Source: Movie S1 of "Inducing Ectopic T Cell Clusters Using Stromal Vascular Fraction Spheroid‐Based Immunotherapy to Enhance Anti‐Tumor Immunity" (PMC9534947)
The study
The authors grow stromal vascular fraction (SVF) cells from mouse adipose tissue, in 2D or as 3D spheroids (SVF SPHs), and test how they interact with dendritic cells and T cells, with a view to cancer immunotherapy in mice.

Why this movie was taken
It is the negative control of a real-time chemotaxis assay in an Ibidi µ-Slide Chemotaxis; the matching test movie has SVF SPHs in the left chamber. Here the left chamber has control medium and no cells loaded; the right chamber was loaded with mouse splenocytes. The observation area between the two chambers is filled with type I collagen (1.5 mg/ml). Greyscale transmitted-light view of unlabelled cells, with no fluorescent marker described; single panel, left chamber at left, collagen in the middle, splenocyte chamber at right. Live imaging over 24 h of incubation (Olympus FV1000); frame interval not stated and no clock printed. A scale bar is at lower right, but its label is cut off.

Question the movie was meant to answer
How do splenocytes behave in and around the collagen over 24 h when no spheroids are in the opposite chamber?

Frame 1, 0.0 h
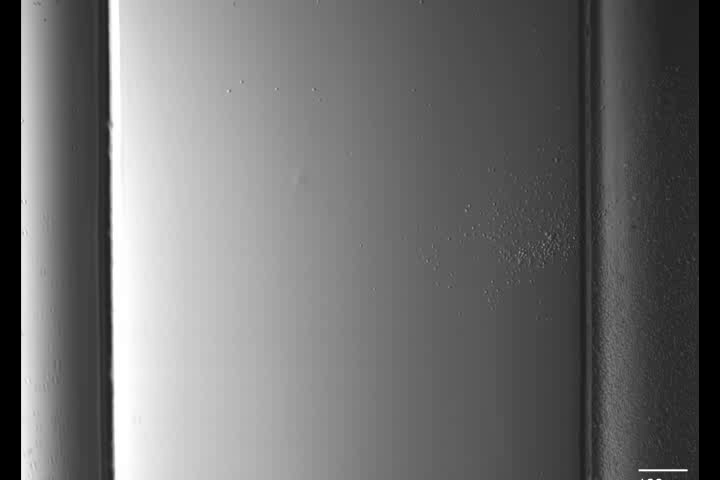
Mouse splenocytes, a mixture mainly of B and T lymphocytes with fewer macrophages, dendritic cells and other leukocytes, sit beside a type I collagen gel that separates them from a chamber holding only control medium. In other collagen assays, leukocytes move by amoeboid crawling: actin pushes the front forward, myosin contraction brings up the rear, and the cell squeezes through gaps between fibres with little need for strong adhesion or matrix digestion. Chemokine receptors can bias that crawling up a gradient, but a cue is not always needed: 20-50% of non-activated human CD4 T cells crawl spontaneously in 3D collagen, with steps averaging about 7 µm/min, while the rest stay round or move only briefly (PMC2276041). Mixed splenocytes, rich in B cells, may behave differently. With no spheroids secreting factors opposite, this control asks how far splenocytes enter and travel on their own, through random motility, serum factors or signals from each other.

At the start, splenocytes crowd their own chamber, most densely along the lower part of the gel border. A fan of small, round cells already lies in the collagen area, thickest near that border, with a few stragglers beyond. Loading flow or a leak at the gel edge probably carried them there, so their position cannot be counted as chemotaxis. Sparse cell-sized bodies also lie in the nominally cell-free chamber and the nearby gel; they could be stray cells or debris, and they set the baseline for judging later arrivals.

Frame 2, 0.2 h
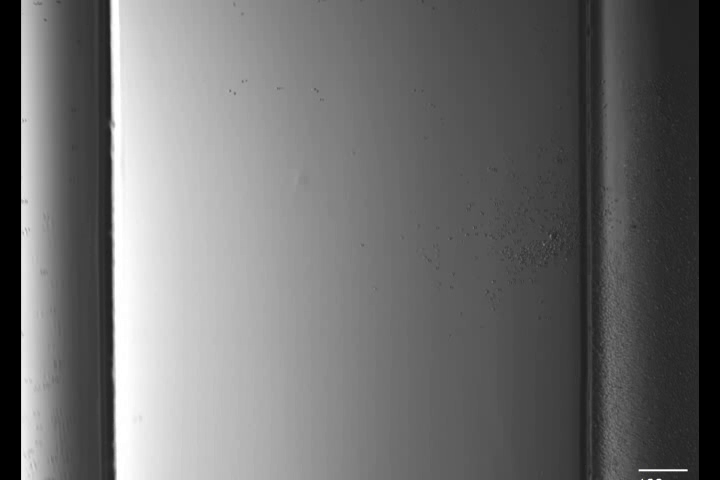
The splenocytes have made no detectable advance through the collagen in this first interval. The fan beside their chamber keeps its outline and its dense core, and the stragglers ahead of it hold nearly the same pattern. The fan and the chamber wall share one apparent shift of well under a micrometre, so it comes from the stage or optics and not from cells choosing a path. Almost every change is a darkening: the bright halves of cells disappear and hardly anything brightens, in gel and chambers alike. A focus shift could do this, and so could a recording that keeps the darkest value reached at each point. Neither reading makes the darker or paired bodies dead, dividing or newly arrived cells, and some pairs could be one cell in two positions.

This stillness weakly supports the earlier view that loading, rather than crawling, put the fan there. At the roughly 7 µm/min measured for spontaneously crawling T cells in collagen (PMC2276041), twelve minutes would allow some 80 µm of path, yet no group of cells has moved ahead of the fan. Slow or delayed migration cannot yet be ruled out. The sparse bodies in the control chamber also stay put.

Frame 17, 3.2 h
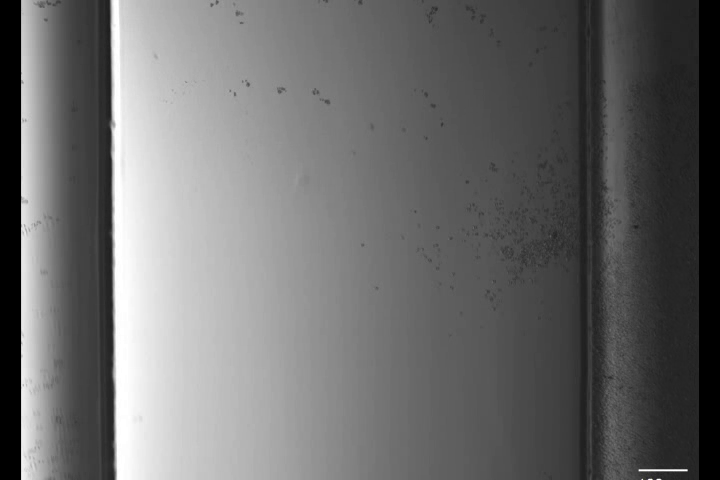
The splenocytes still show no collective invasion of the collagen after three hours, although a few bodies elsewhere seem to move. Darkening here practically never reverses, so the movie behaves like a running record of the darkest value at each point, and a cell's footprints stay after it moves on. Few new footprints appear ahead of the fan, which argues against a spreading front. The fan's preserved outline is weaker evidence, because a cell that left its place would leave its mark behind.

Sparse bodies far ahead of the fan grow into dark clumps by adding marks beside themselves. Read as footprints, these are stray cells jostling within one or two cell widths; swelling, deposits or focus drift remain possible. Near the control chamber, small specks appear one after another in a string that lengthens about 100 µm toward that chamber. At roughly 0.6 µm/min this is far slower than fast T-cell crawling, and it fits a slow stray cell or a drifting particle. It starts far from the fan, so it is not splenocytes crossing the gel. The packed splenocyte layer loses its pebbled look as the bright parts of cells are overwritten, which cannot show death or activation.

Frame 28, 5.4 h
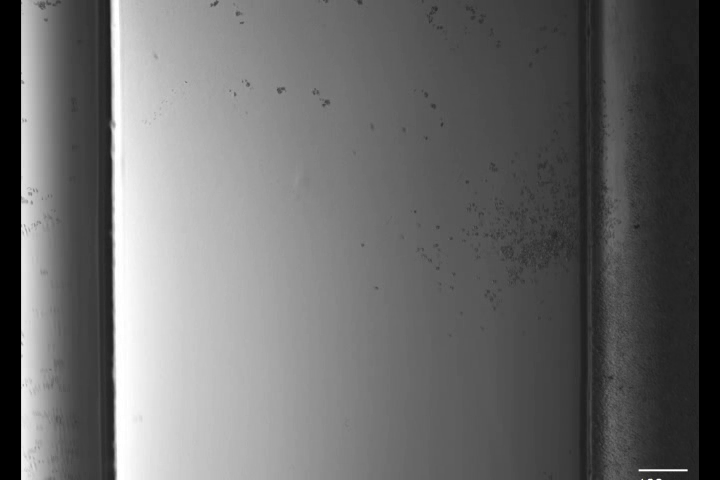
The splenocytes still send no front into the collagen between three and five hours, while a few isolated bodies far from the fan leave trails. Very few new footprints appear beyond the fan's foremost stragglers, so neither random crawling nor attraction to medium alone carries the population forward. Movement inside the crowded fan cannot be excluded, since old marks persist there.

Near the control chamber, the string of specks lengthens by about another 50 µm toward that chamber. Its older end only loses contrast as the surrounding gel darkens, so nothing there is dissolving. In the control chamber itself, cell-sized marks appear one at a time and begin to trace a curved path. Above the fan, high in the gel, two more chains lengthen toward each other. Marks added singly and in order along bending paths suggest slow, undirected wandering by a handful of stray cells, with specks smaller than the fan's splenocytes perhaps being particles or out-of-focus cells. Droplets forming along a moving edge remain possible but would less readily explain similar trails in separate places. No trail links any of these bodies to the splenocyte chamber.

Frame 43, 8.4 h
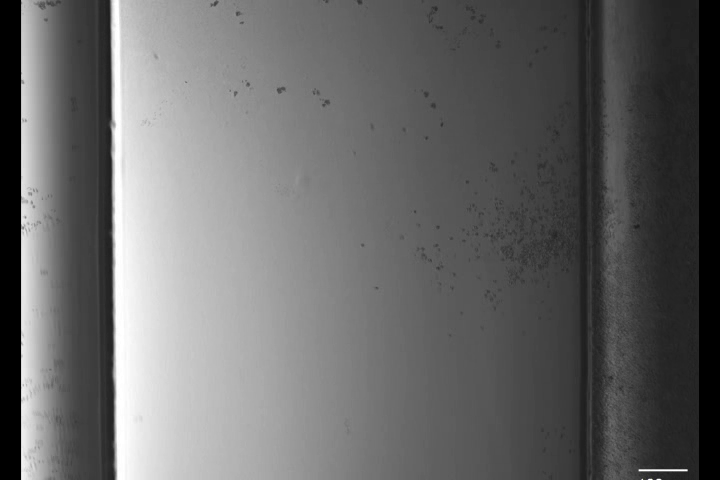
One or a few splenocytes probably enter the collagen well below the fan during this interval, wander a short way and turn back. The first mark appears about 20 µm inside the splenocyte border at 5.4 h. By 6.2-6.6 h new marks lie about 70-80 µm in, and those added up to 8.4 h step back toward the border. That order, inward and then outward, fits slow random crawling better than a pull toward the control medium. Cells drifting into focus could also produce separate marks.

Most splenocytes form no front. The fan's outline holds, and its leading stragglers gain new marks only about one cell width from old ones, near the end of the interval, which suggests jostling in place. Unpolarised, confined or failing cells would all look like this.

The string near the control chamber extends a little further, then stops advancing at about 6.5 h. In mid-gel, a fine speckled patch forms and fine specks gather around the dark clumps, all far from any stream of cells. Slow stray cells, particles or deposits could make these.

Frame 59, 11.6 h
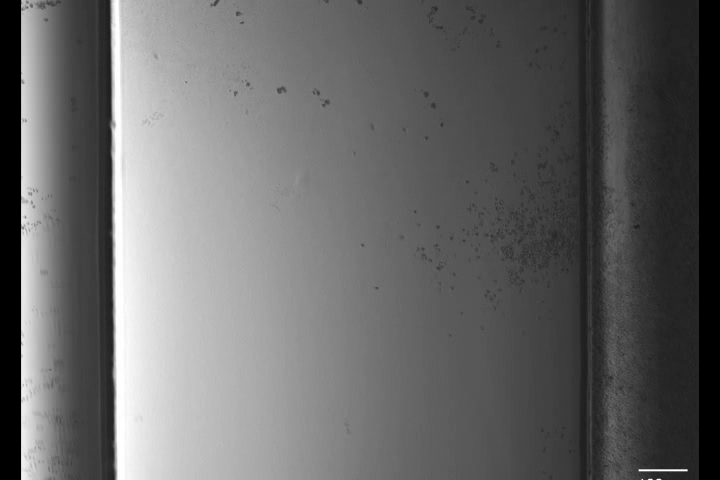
A second small excursion probably begins above the fan, while the splenocytes as a whole still form no front as the control approaches twelve hours. At 10.2 h a mark appears about 30 µm inside the splenocyte border, and by 11.4 h further marks, added in order, lie about 80 µm in. A single splenocyte crawling at roughly 0.7 µm/min would leave such a trail; a body drifting into focus is less likely to do so in sequence. No other cells follow it. The earlier entrants below the fan gain almost no new marks after about 9 h, so that excursion has stopped or left view.

The foremost stragglers add only a few marks beside old ones. Most cells probably lack sustained motility, whether through quiescence, confinement or loss of health. Mouse CD4 T cells deprived of cytokines in culture undergo measurable spontaneous apoptosis by 48 h (PMC3013115), but nothing here shows death.

The speckled patch near the control chamber becomes denser at its stalled end, and a short new trail extends from the mid-gel patch, as if something small were lingering locally in each place. No splenocytes are seen travelling to either.

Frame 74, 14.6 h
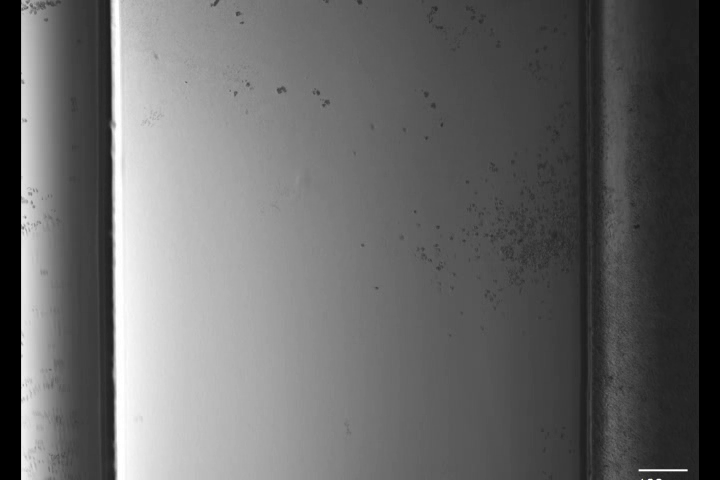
The lone body above the fan keeps wandering between 11.6 and 14.6 h, and the splenocytes behind it do not follow. Its trail reaches roughly 100 µm into the collagen, turns, and by 14.6 h is bending back toward the splenocyte border. A turn away from the control medium suggests undirected exploration by one or a few cells. Bodies already there and merely gaining contrast would not be expected to add marks in this curving order.

The fan keeps its outline, no new marks advance beyond its foremost stragglers, and the entrants below it add nothing. The population therefore shows very little outward motility, even though at least one cell probably remains alive and able to crawl. Quiescence, confinement or failing health in the rest would look the same.

Near the control chamber, fine speckling thickens around the dark clumps and at the end of the old string. In mid-gel, the faint trail gains a separate segment on its control-chamber side. These specks are smaller than the fan's splenocytes and stay local, so slow stray cells, particles and deposits all remain possible.

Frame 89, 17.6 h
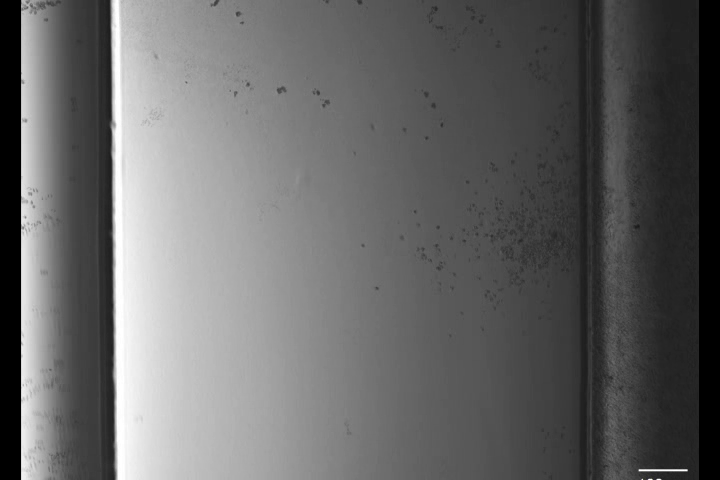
Between about 14.6 and 17.6 h the splenocytes again send no front into the collagen, but the lone wanderer above the fan continues back toward its own border. Its trail adds marks in order over some 20 µm or more, much more slowly than its way in. A cell that enters, loops and drifts back is exploring locally without a guiding cue, and its slowing could reflect fatigue, confinement or declining health.

The fan and its foremost stragglers keep the same arrangement apart from occasional darkening beside old marks, and the group below gains nothing. Because footprints persist in this recording, the lack of new ones ahead of the fan is good evidence that no cells advanced, although cells moving over ground already marked would be missed.

The control side is not quite static. The patch at the end of the old string becomes denser, a second small cluster of specks forms beside an isolated dark spot, and marks accumulate low in the control chamber. The mid-gel trail lengthens slightly. Each change stays within tens of micrometres, and none is connected to the splenocyte chamber.

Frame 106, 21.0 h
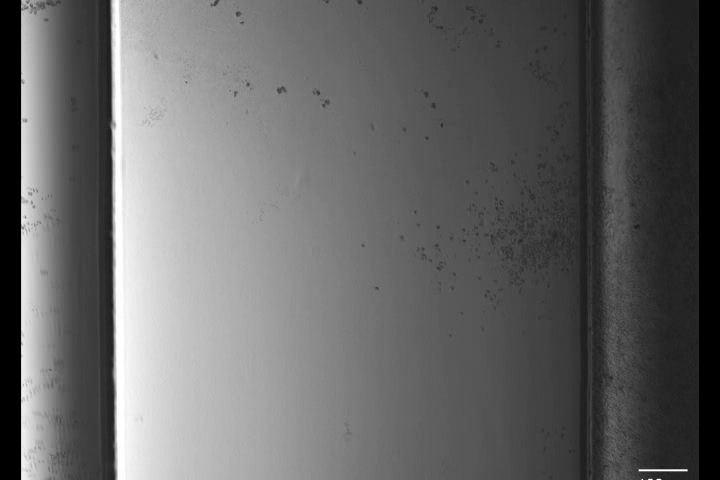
The splenocytes form no front between 17.6 and 21.0 h, and the few wandering trails are nearly spent. The fan and its foremost stragglers keep their arrangement and the group below adds nothing. The trail above the fan gains only a few marks, still on the side facing its own border. Small additions also continue within the speckled patch near the control chamber and along a short chain low in mid-gel, each only a cell width or so at a time.

Near the end of the planned 24 h, a slow-starting response becomes less likely. In other systems, lymphocytes can take hours to become motile after activation, but no such late phase has appeared here. Medium alone does not draw a visible wave of cells through the gel. New footprints are now scarcer than in the first hours, so even the random, local movement is waning, as would happen if cells settled, became confined or lost viability. The fan present from the start is a loading background to discount in the spheroid movie, where only cells leaving marks beyond their starting positions would suggest recruitment.

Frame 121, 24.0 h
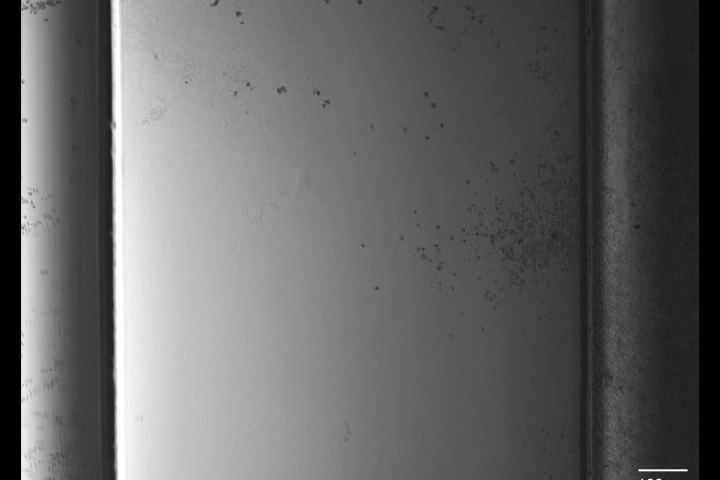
The splenocytes finish the 24 h assay without visibly invading the collagen. From 21.0 to 24.0 h, the fan keeps its outline, no marks advance beyond its foremost stragglers, and almost nothing is added far from the splenocyte border. The trail above the fan and the speckled patches on the control side gain only small marks beside existing ones, with no cells travelling to them from the splenocyte chamber.

Without spheroids opposite, neither medium nor the splenocytes' own signals produce detectable mass migration. Since footprints persist in this recording, an advancing stream would have left a lasting trail, which makes the absence of one convincing. The same persistence means the fan's steady pattern cannot show that each cell stayed still. Spontaneous crawling is common among human CD4 T cells placed in collagen (PMC2276041), so such sparse movement is not simply what any resting lymphocyte would do; cell type, failure to cross the gel edge, confinement or lost viability could each contribute. This control sets a low background of rare, short, undirected excursions, but by itself it cannot show how many of these cells were able to respond. A viability check would help.

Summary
Splenocytes are mostly lymphocytes. In other collagen assays, leukocytes squeeze through the mesh by actin-driven amoeboid crawling, and chemokines can bias their direction. Here, with only control medium opposite, the splenocytes formed no invasive front. At 0.0 h they packed their chamber, and a fan of cells already lay in the adjoining collagen, probably carried there during loading. The recording darkens but practically never re-brightens, so it behaves like a running tally in which a cell's footprints remain after it moves on. Read this way, a few bodies wandered. A string of specks near the control chamber lengthened by about 150 µm by 5.4 h, and marks traced a curved path in the control chamber at about 2-6 h. One or a few probable splenocytes entered below the fan to about 70-80 µm and turned back (5.4-8.4 h), and another entered above it at 10.2 h, reached roughly 100 µm and curved back from about 14 h. New marks became scarce after that. Distances assume that the cut-off scale label reads 100 µm, which fits a gel about 1 mm wide.

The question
Without spheroids, no wave of splenocytes crosses the collagen. The movie answers this clearly for mass migration, because travelling cells would have left lasting marks and few appear ahead of the fan: compare 0.0, 3.2, 11.6 and 24.0 h. Beyond about 300 µm from the splenocyte border, detectable marks rise only from about 24 to 85 by the 24.0 h frame, many of them in the clumps and strings on the control side. In the companion spheroid movie, which has the same tally-like behaviour, they rise from about 16 to 600 over as many frames, so such migration would have been visible here. It answers only partly for individual cells: the short border excursions are probably real but undirected, and motion inside the fan is hidden by old marks. It cannot show why most cells stay, or how many could respond. With one well of each kind and different starting layouts, the comparison is suggestive. The frame interval is not stated, so times and speeds are nominal.

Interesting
1. Sparse bodies become larger dark clumps by 3.2 h, and strings of specks grow elsewhere. The ordered, bending strings suggest slow stray cells or particles leaving footprints; the clumps could be cells jostling in place, or swelling, bubbles or deposits. Confidence is high that marks are added in sequence, low about what makes them. The unprocessed frames, nuclear and viability dyes, and a cell-free gel would test it.

2. Trails enter beside the splenocyte border, below the fan and later above it, and both turn back. They are probably one or a few spontaneously motile leukocytes moving at under a few micrometres per minute. Confidence in movement is moderate, in cell identity low. Labelled splenocytes tracked through z-stacks, then stained for T, B and myeloid markers, would decide.

3. The fan sends almost no cells forward for 24 h, although 20-50% of non-activated human CD4 T cells crawl spontaneously in collagen (PMC2276041). Cell type, quiescence, confinement or death could explain the difference. Confidence in the missing advance is high, in its cause low. Adding CCL19 or CCL21, pre-activating T cells, loosening the collagen and staining for viability would separate these.

